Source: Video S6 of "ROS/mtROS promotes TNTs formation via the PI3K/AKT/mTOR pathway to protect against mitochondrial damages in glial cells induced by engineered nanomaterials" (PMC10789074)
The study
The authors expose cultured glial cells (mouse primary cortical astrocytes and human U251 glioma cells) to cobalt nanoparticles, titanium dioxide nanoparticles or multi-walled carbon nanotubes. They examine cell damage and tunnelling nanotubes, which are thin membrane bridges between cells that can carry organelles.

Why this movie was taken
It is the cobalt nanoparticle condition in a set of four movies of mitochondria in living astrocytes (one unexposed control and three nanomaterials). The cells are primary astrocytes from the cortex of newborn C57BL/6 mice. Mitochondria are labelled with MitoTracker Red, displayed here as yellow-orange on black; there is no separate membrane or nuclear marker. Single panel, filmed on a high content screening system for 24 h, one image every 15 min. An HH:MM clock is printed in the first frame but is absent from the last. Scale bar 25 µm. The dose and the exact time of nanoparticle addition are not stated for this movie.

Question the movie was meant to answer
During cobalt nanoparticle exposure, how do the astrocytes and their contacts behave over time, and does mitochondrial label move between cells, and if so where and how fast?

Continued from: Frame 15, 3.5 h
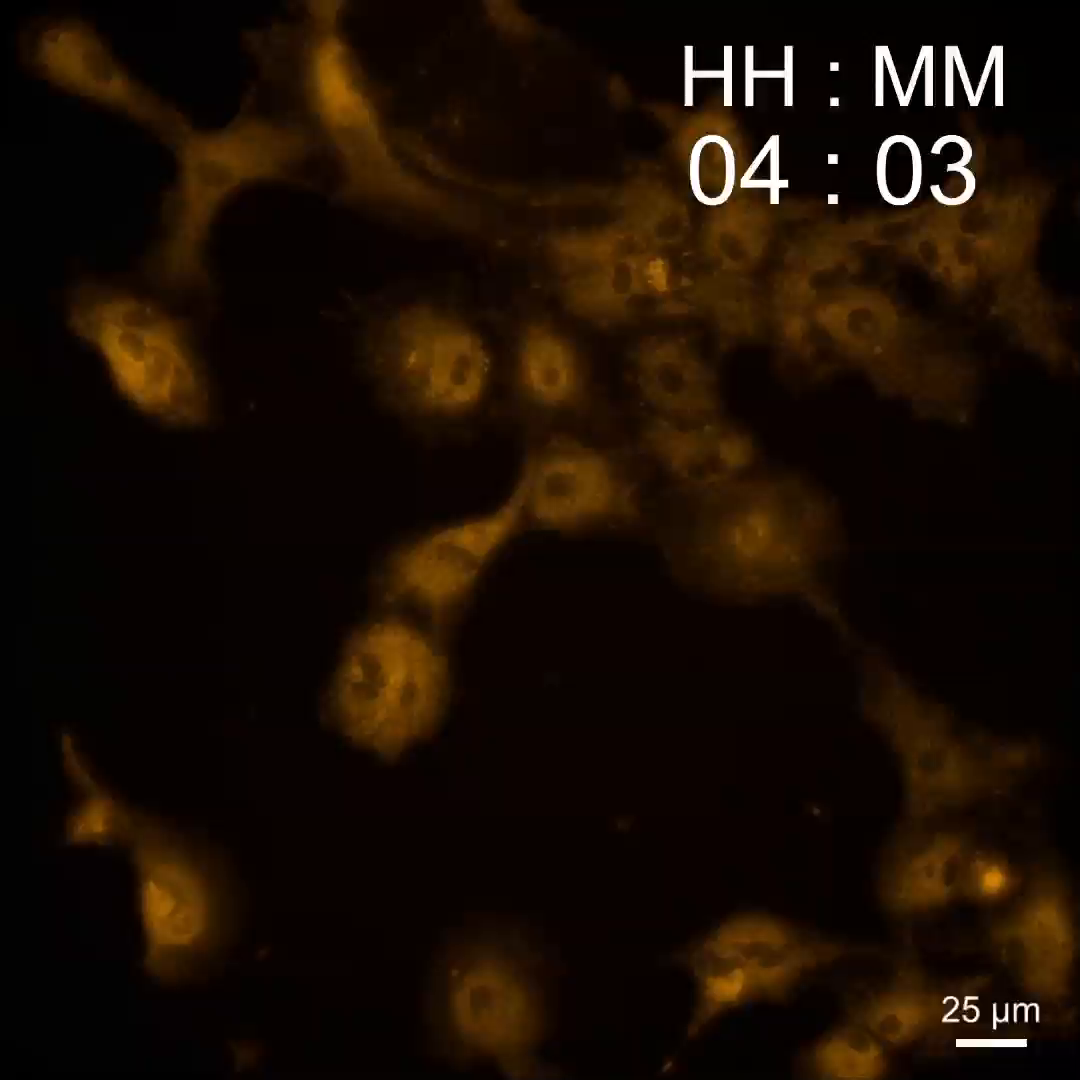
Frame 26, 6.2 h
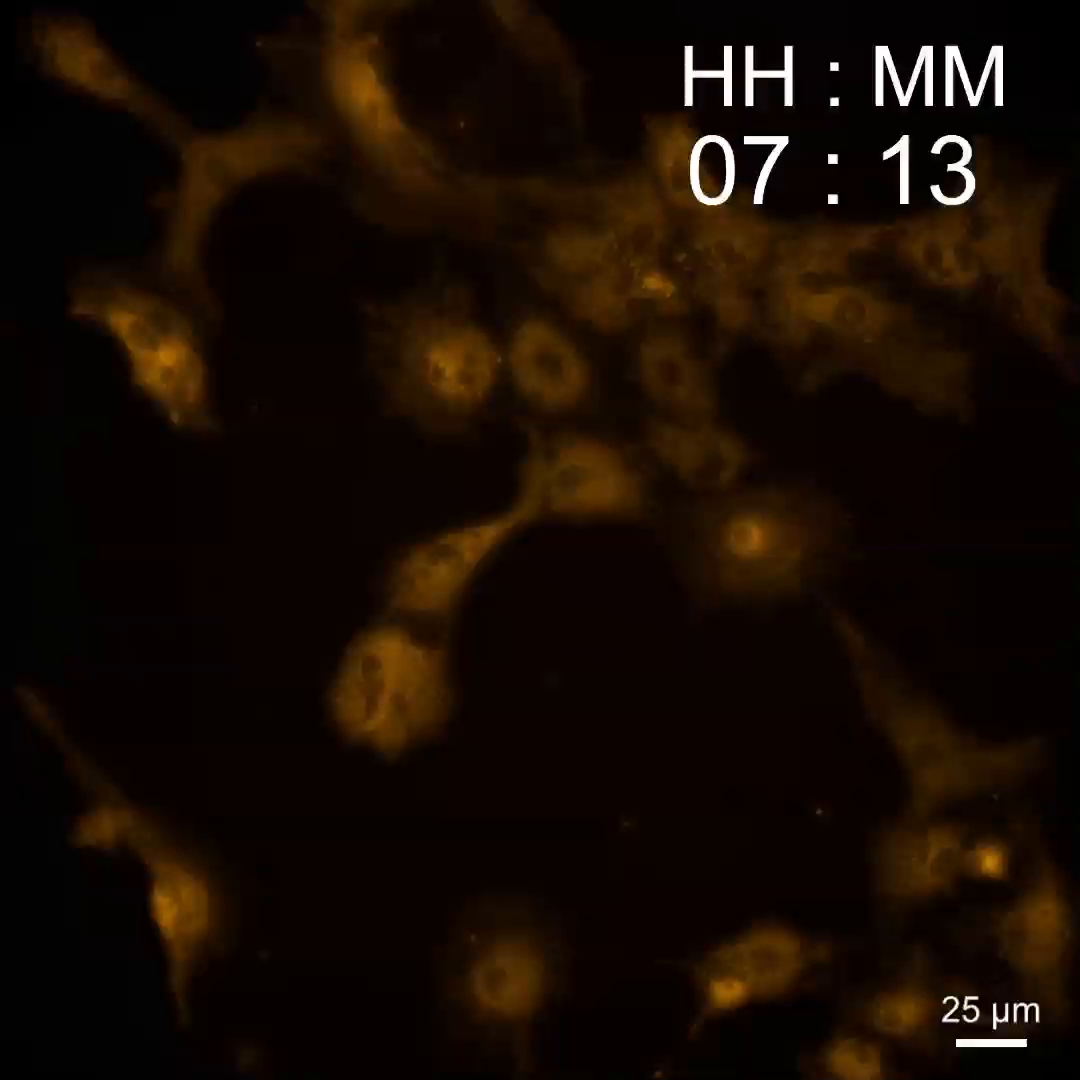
The astrocytes are diverging: some re-extend while one large cell draws its label inward, so this is not uniform collapse between 04:03 and 07:13. The small cell above the chain broadens again and its nucleus becomes clearer, so its earlier narrowing was reversible, not progressive injury. The lower-left cell elongates, pushing its upper process roughly 20 µm farther into empty space and drawing out a tail at its other end, probably through cytoskeletal remodelling.

The large lower-edge cell goes the other way. Its label tightens into an intense ring around the nucleus, mostly after 05:12, while its periphery fades. Mitochondria gathering there, as other stressed cells can do, or rounding would both fit. The root of its process is now barely resolved, so this contact may be thinning or breaking, though focus could hide it. No cargo crosses it.

The rosette becomes smaller and flatter. Most contacts persist amid general dimming, which cannot by itself establish depolarization.

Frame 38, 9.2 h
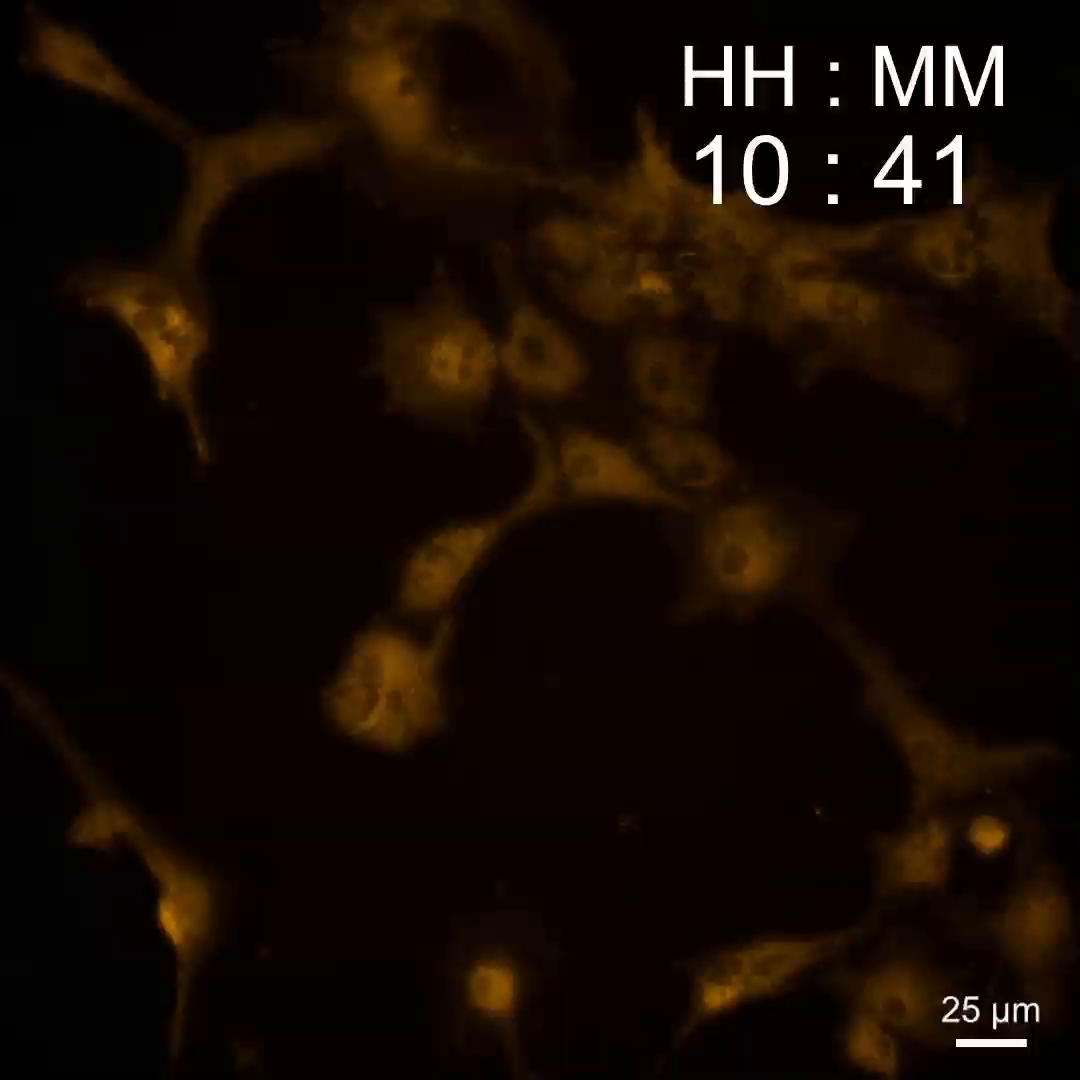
The large lower-edge astrocyte is recovering its spread form: its tight perinuclear ring loosens from about 08:57, and by 10:41 label fills a broader area around a clear dark nucleus. Mitochondria redispersing as the cell flattens would fit, so the earlier gathering was reversible, not terminal collapse. Its process can again be traced close to the cell, so that contact probably held.

The chain cell above it draws out a tapered process toward it, probably making new contact, though their margins overlap too faintly to be sure. A second branch from the chain cell extends up toward the small cells above, making a three-way junction. Farther down the chain, the link to the chain's end cell thins to a narrow strand. The upper-left and lower-left cells lengthen their tails, so motility continues.

By contrast, the bottom cell rounds into a compact, intense body on a thin tail inside a faint, shrinking skirt, and the lower-right bright body becomes smooth and spherical. Rounding before detachment or death is possible, but neither cell fragments. No labelled cargo crosses any contact.

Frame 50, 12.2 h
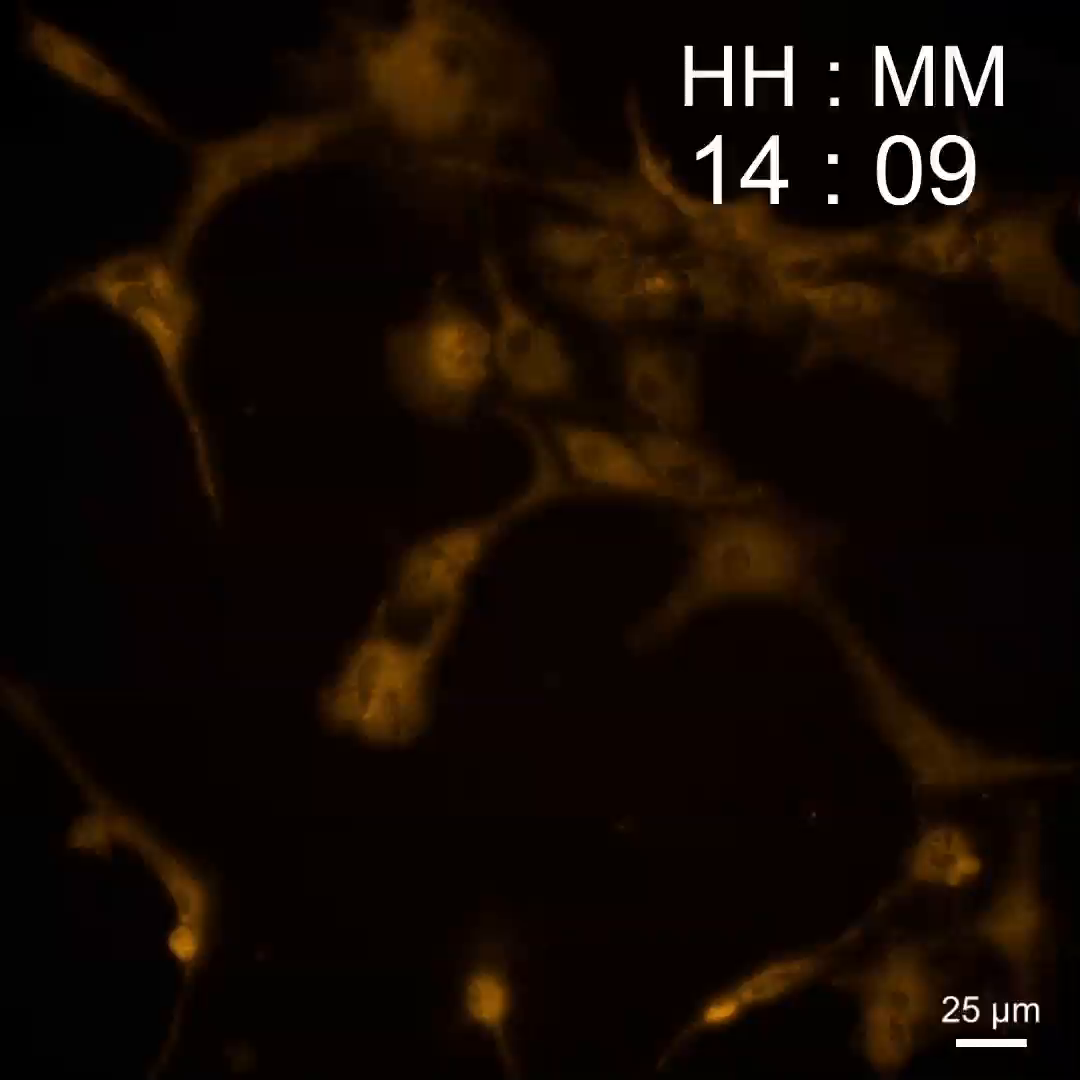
The lower-right astrocytes show the clearest change: the spherical bright body and its compact neighbour draw together. They are separate at 10:41, touch by about 11:50, and form one lobed, strongly labelled mass by 13:34 to 14:09. Engulfment, adhesion or one cell rounding over the other would all fit. Label is brought together, but without a membrane marker this is not shown to be mitochondrial transfer. The spindle-shaped cell below narrows, and its thin process now reaches almost to this mass, probably as contact, with no cargo seen moving along it.

Elsewhere the network still remodels. The large lower-edge astrocyte stays spread and pushes out a blunt new process, supporting recovery. Two strands now bridge the middle cell of the chain and the chain's end cell around a gap, so that link has not failed. The upper-left cell's tail lengthens by roughly 20 µm. In contrast, the lower-left cell's bright region condenses into a small sphere at its edge, perhaps a bleb or attached debris. Stress therefore appears local, and its cause remains unproven.

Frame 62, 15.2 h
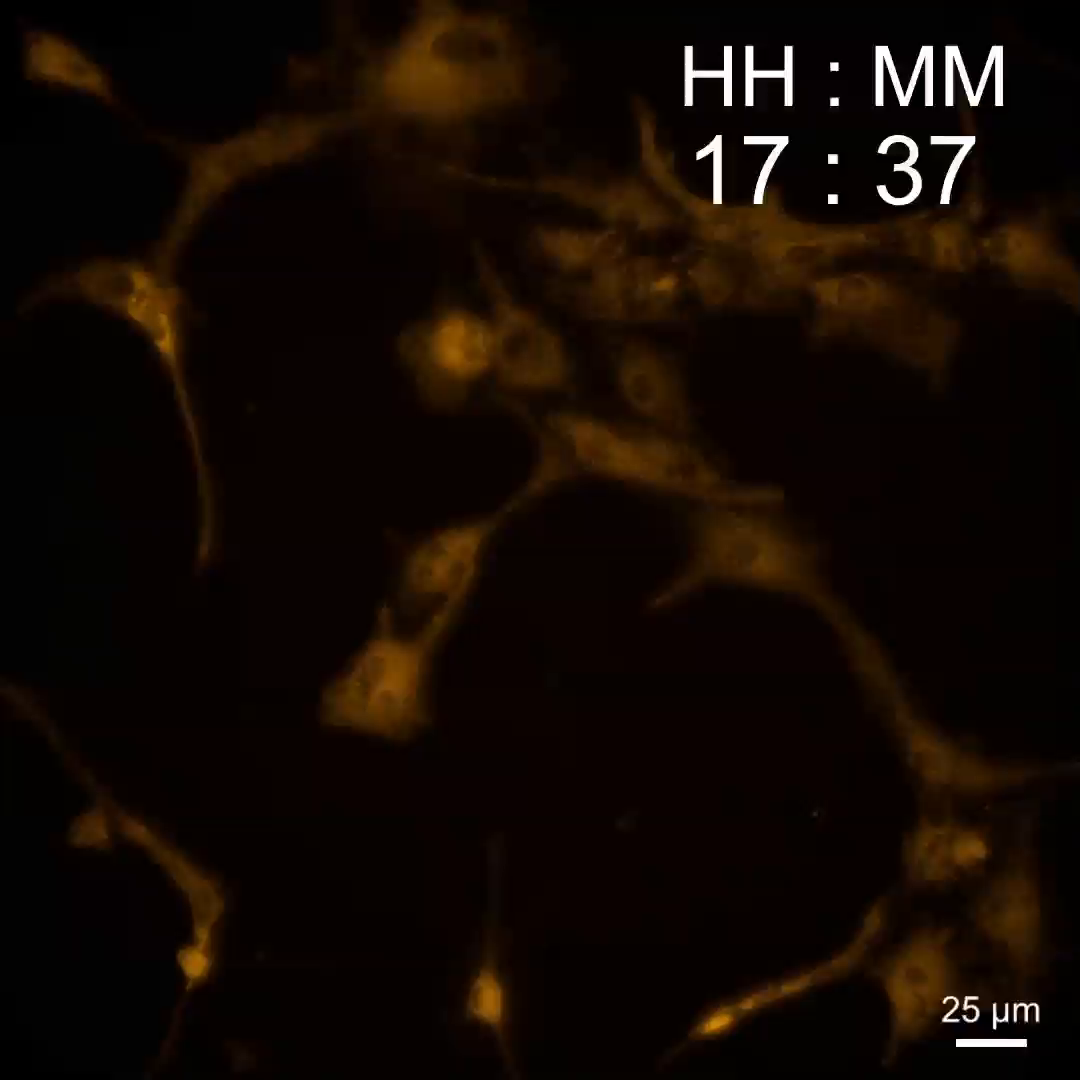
The astrocytes keep exchanging contacts rather than collapsing, pulling back in some places while extending in others. The chain's end cell loses one of its two strands to the middle chain cell by about 16:27, leaving a short spike on its edge. The other strand holds, so this looks like local retraction. In the upper-left corner, a cell draws its body back and its broad link thins to a fine strand. Nanotubes can form this way when cells separate, but this may simply be a stretched process.

The bottom cell sends out a thin process, visible from about 15:18 and roughly 45 µm long by 17:37, so its rounding was not terminal. The lower-right mass also flattens around a dark nucleus, with the bright lobe still on one side, which favours re-spreading over death.

The chain's process toward the large lower-edge cell now ends bluntly beside it, so new contact there remains unproven; that cell's own blunt process shortens and narrows. No cargo is seen crossing any strand.

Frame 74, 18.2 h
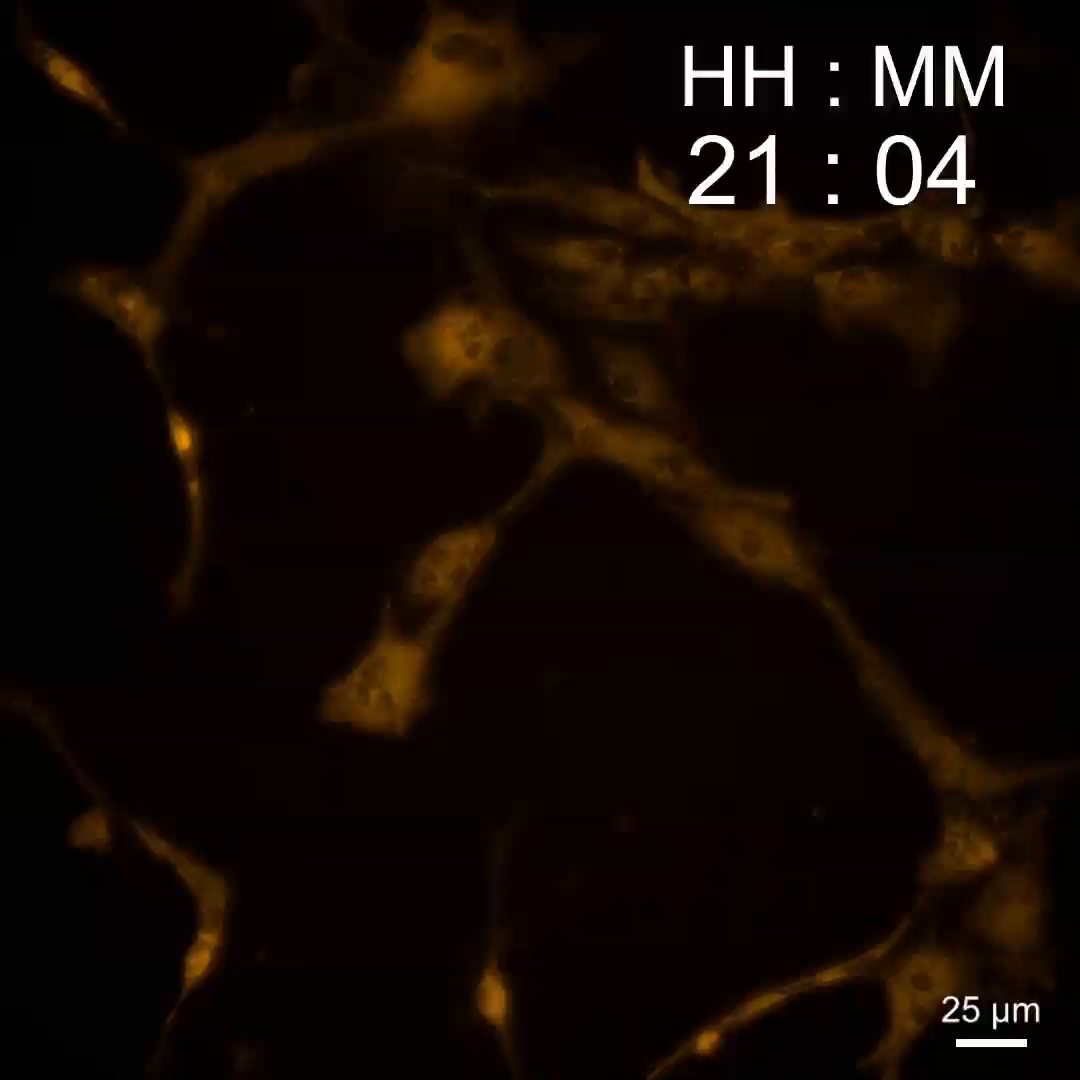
The upper-left astrocyte, the left-hand cell that began with the intense bodies, provides the movie's clearest movement of label. A bright cluster stretches out of its body from about 18:11 and travels down its long tail, covering roughly 30 µm between 19:21 and 21:04, about 17 µm per hour. Single mitochondria on microtubules usually move much faster during runs, so this is more likely a packed cluster carried with moving cytoplasm, or the body of a slender, overlapping cell gliding away. The second option fits the several nucleus-like areas seen in this body earlier. The tail also lengthens by about 15 µm but ends freely, so no recipient is visible and transfer is not shown.

The large lower-edge cell withdraws its blunt process by about 19:21 and becomes spindle-shaped. The lower-right spindle's process thins and now appears continuous to the neighbouring mass, with label beaded along it but no demonstrated crossing. At the lower left, the compact bright body stays fixed while the cell's process narrows and draws past it, leaving only faint signal between them. The sphere at that cell's other end merges into its elongated outline, so a bleb or debris is less likely. The upper-left corner strand remains as a faint line, while the rosette loses its bright deposit, through dispersal, loss or focus. Most cells remain attached.

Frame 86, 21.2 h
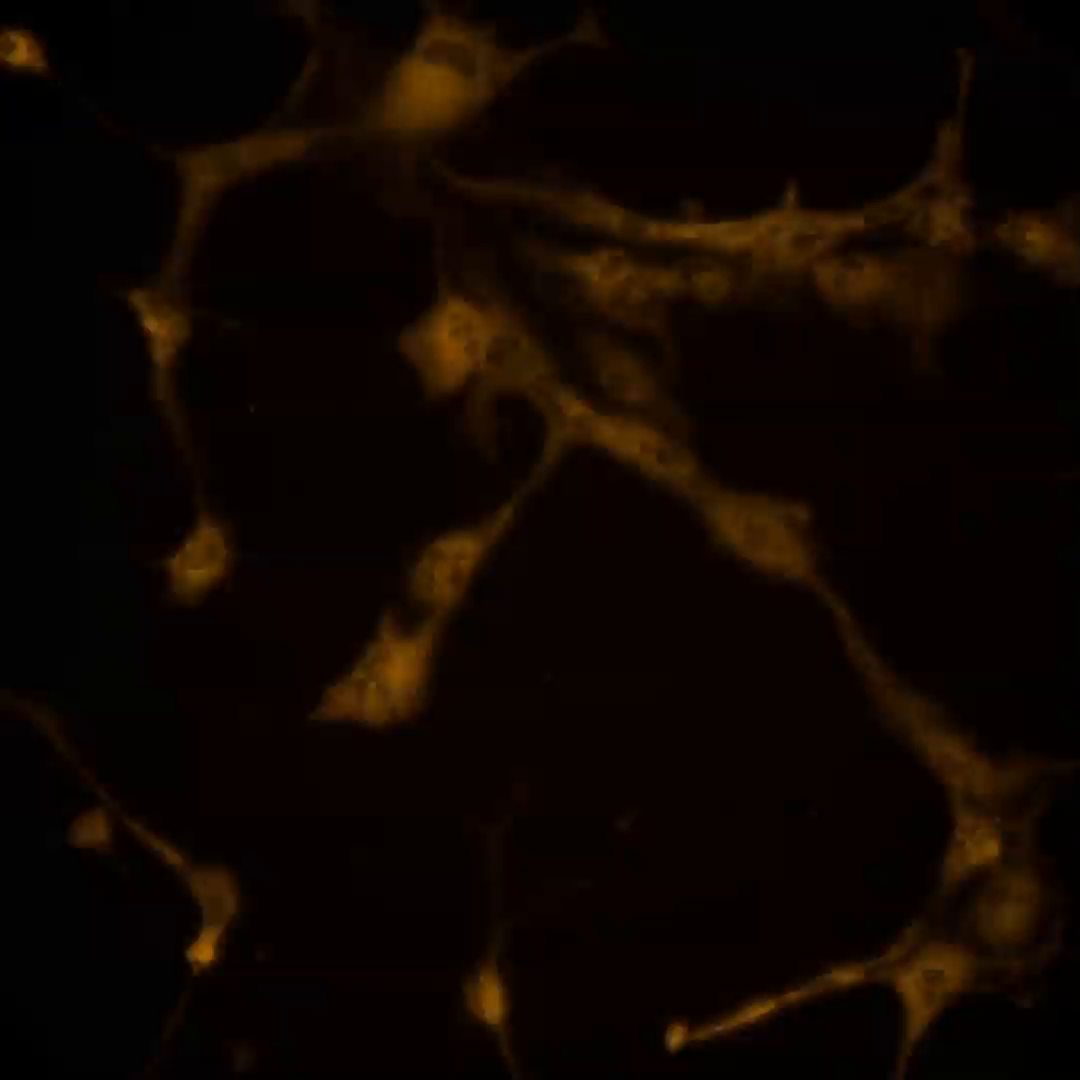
The bright unit travelling down the upper-left astrocyte's tail now looks like a cell body, not a mitochondrial packet. It moves about 45 µm farther, at roughly 20 µm per hour, stalls by about 23:23, then broadens into a roughly 20 µm body with label around a darker, nucleus-like centre. The tail tip stays almost fixed while the body closes on it, and a thin strand still links it to the cell behind. This favours a gliding cell: a nucleus and mitochondria pulled together through a slender process, probably by cytoskeletal traction. It is cell translocation, not demonstrated organelle transfer.

In the upper-left corner, the cell withdraws toward the field edge, and the faint strand now spans a widening gap, a nanotube candidate or a stretched process. A small labelled swelling remains on it without clear travel. At the lower right, the spindle's tail shortens and its bright bead slides about 12 µm outward into a blunt knob by about 22:14, consistent with tail label gathering as the tail is lost. The chain's blunt process shortens, and the lower-left cell's bright end narrows at its neck.

Most contacts persist after a day, with no widespread death. The unexposed companion movie also shows margins drawn in, spindles and thin beaded strands, so these features cannot be assigned to cobalt.

